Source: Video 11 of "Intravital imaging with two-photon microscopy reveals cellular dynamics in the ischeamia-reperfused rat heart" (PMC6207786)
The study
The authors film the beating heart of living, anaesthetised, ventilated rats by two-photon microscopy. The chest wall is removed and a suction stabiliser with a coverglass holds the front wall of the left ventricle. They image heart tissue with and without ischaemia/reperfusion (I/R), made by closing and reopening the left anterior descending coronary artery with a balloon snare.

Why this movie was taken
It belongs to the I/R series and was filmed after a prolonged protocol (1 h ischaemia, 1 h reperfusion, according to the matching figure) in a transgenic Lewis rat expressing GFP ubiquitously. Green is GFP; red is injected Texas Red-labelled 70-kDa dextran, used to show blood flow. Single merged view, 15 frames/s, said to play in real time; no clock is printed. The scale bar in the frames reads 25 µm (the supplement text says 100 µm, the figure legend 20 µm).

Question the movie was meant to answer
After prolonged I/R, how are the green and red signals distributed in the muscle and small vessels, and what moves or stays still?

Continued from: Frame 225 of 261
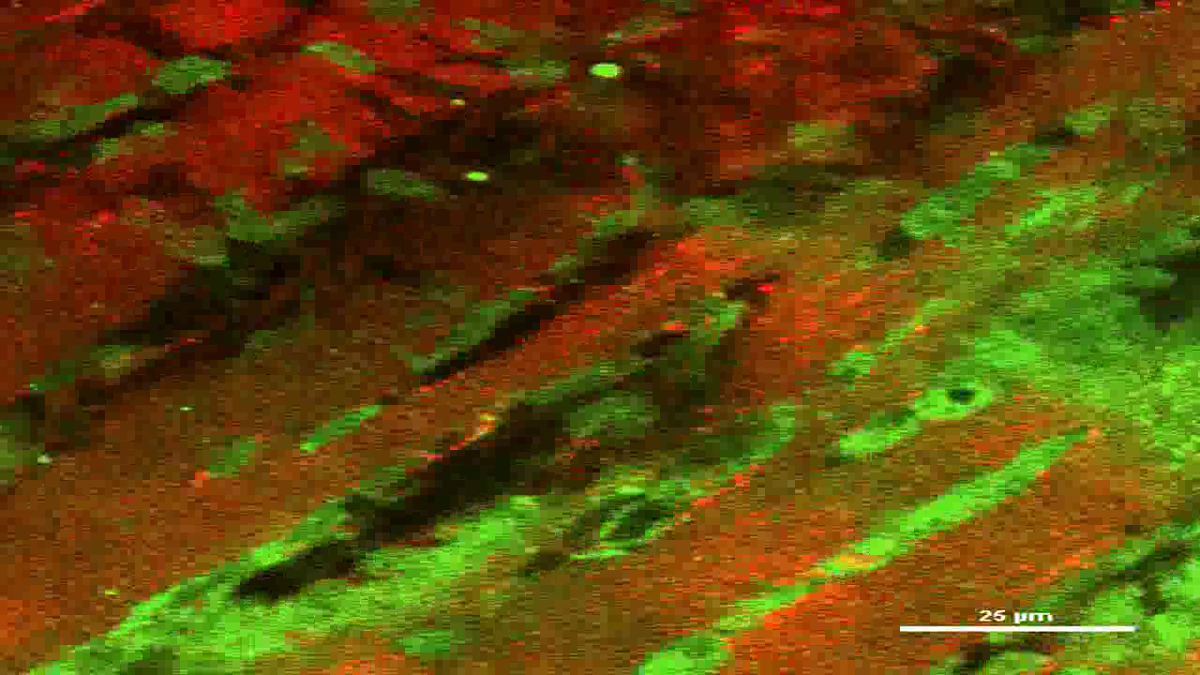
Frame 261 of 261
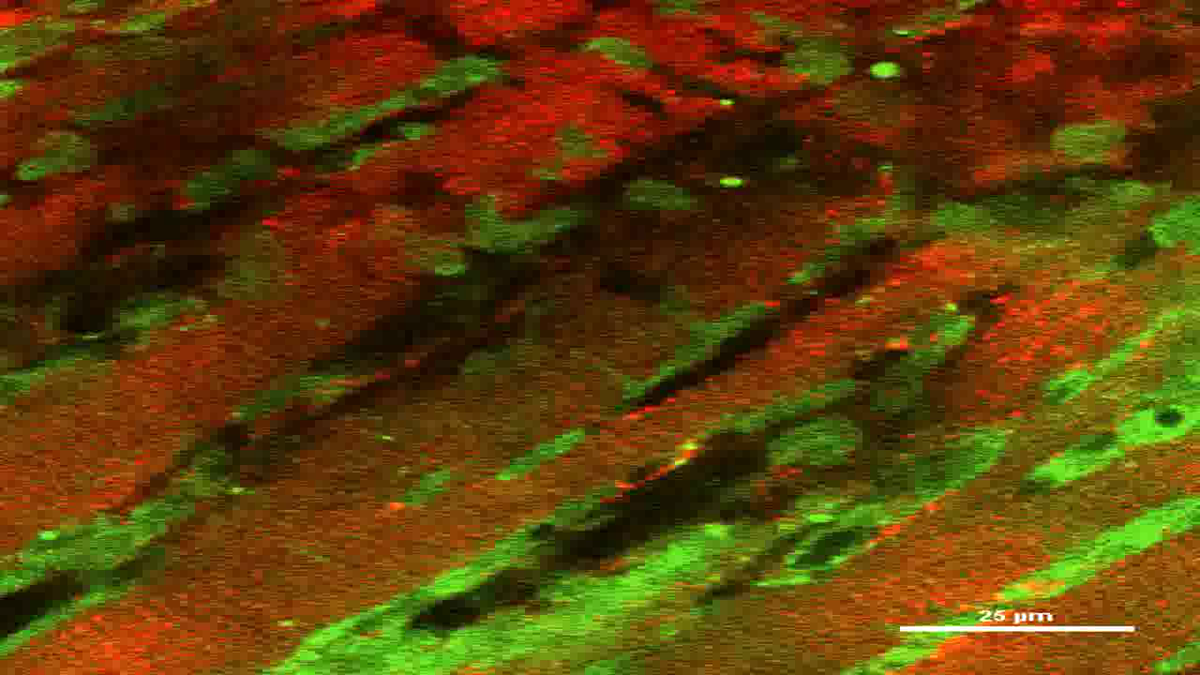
The tissue ends the film as it began: injured muscle and dark, tracer-poor channels, moved by a heart that still beats or by a chest that is still ventilated. Over the last 2.4 s the wall keeps its 0.53 s rhythm. Cells are thrown outward a little over 30 µm in 0.13 s, hover briefly, then drift back, and one full cycle returns them to within about 2 µm. The larger ring rounds only during the fast outward pull and flattens again, so its shape follows the motion, not a pulse of blood.

GFP-retaining cells closely flank a narrow dark channel exposed at the far end of the excursion, as endothelium would, yet it too lacks clear dextran. Over some 17 s the spots stay fixed to the gap's wall, and the dextran-channel signal of GFP-poor fibres stays within about 3%. Together this fits patchy muscle injury that was complete before filming. No-reflow is one possible reason for the dark channels, but the film shows missing tracer, not stopped blood: it cannot show when leakage occurred, whether anything blocks the vessels, or whether unlabelled red cells still pass.

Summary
The ventricular wall depends on capillaries running between cardiomyocytes and on membranes that keep plasma and cytoplasm apart. Here the membrane barriers appear to have failed before filming. From the first frame, muscle-sized territories are GFP-poor and carry signal in the dextran channel, while slender cells between them and a few broader territories retain GFP. In the same study's uninjured heart the pattern is reversed: muscle is filled with GFP and dextran lies inside the capillaries. Dark channels and GFP-bordered lumens between the fibres lack clear dextran.

Over about 17 s the wall swings some 35 µm every 0.53 s or so, roughly 33 cycles, with a fast outward throw and a slower return. The kymograph shows this rhythm staying steady to the end. Heartbeat or ventilation could drive it, and no fibre visibly shortens on its own. Cells seen at 0 s lie within about 1 µm of where they were at 12.2 s (frame 184), with the same neighbours, and the fibres' dextran-channel signal stays within about 3% over the film. The tissue therefore shows no further leakage or recovery. This fits established muscle injury; no-reflow is possible, but the film records neither its onset nor whether the vessels are blocked.

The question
The movie answers this partly. The distribution is clear in frames 1, 7 and 184: dextran-channel signal fills broad GFP-poor fibres, most strongly in one group of block-like profiles; GFP persists in slender interstitial or endothelial cells and patches of probable muscle; the presumed vessels hold little of either. The whole tissue moves cyclically (frames 1-9, 51, 261 and the kymograph). Relative to it, cells, wall spots and dark channels stay put, and no GFP-positive blood cell or tracer visibly passes. Whether blood flows is not answered. Unlabelled red cells in tracer-poor plasma would be invisible, and the study's footage from before ischaemia also shows dark vessels. In the companion movie after the same prolonged protocol, by contrast, a large vessel does hold dextran, so tracer loss is not uniform after this injury. Vessel identity is inferred, and without a same-region control the fibre signal is not proven to be leaked dextran.

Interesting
Slender non-muscle cells keep GFP directly beside GFP-poor fibres. They may survive reperfusion better than cardiomyocytes, or cardiomyocytes may simply express less transgene; fibre brightness already varies in this study before ischaemia, although most muscle there is GFP-filled. Confidence is moderate. Imaging one field before and after I/R, with a membrane-impermeant nuclear dye and an endothelial label, would separate these.

Fibres carry dextran-channel signal while adjacent channels lack it, and the signal is stronger in one group of fibres. Tracer may have entered earlier and since cleared from, or been shut out of, the lumens, with the stronger fibres damaged earlier or more severely; autofluorescence or depth could also contribute. The study's shorter reperfusion movie shows a similar contrast, with muscle outshining a large vessel's lumen. Confidence is low to moderate. Dextran-free I/R controls, spectral imaging, and two dextrans of different colour injected before and after reperfusion would test this.

Spots, some with both signals, stay fixed to the gap's wall to within about half a micrometre. They may be dextran held by endothelium or perivascular macrophages, lodged platelets or autofluorescent granules. I am fairly sure they are anchored, but not what they are. Platelet and macrophage labels, with dextran-free controls, would help.

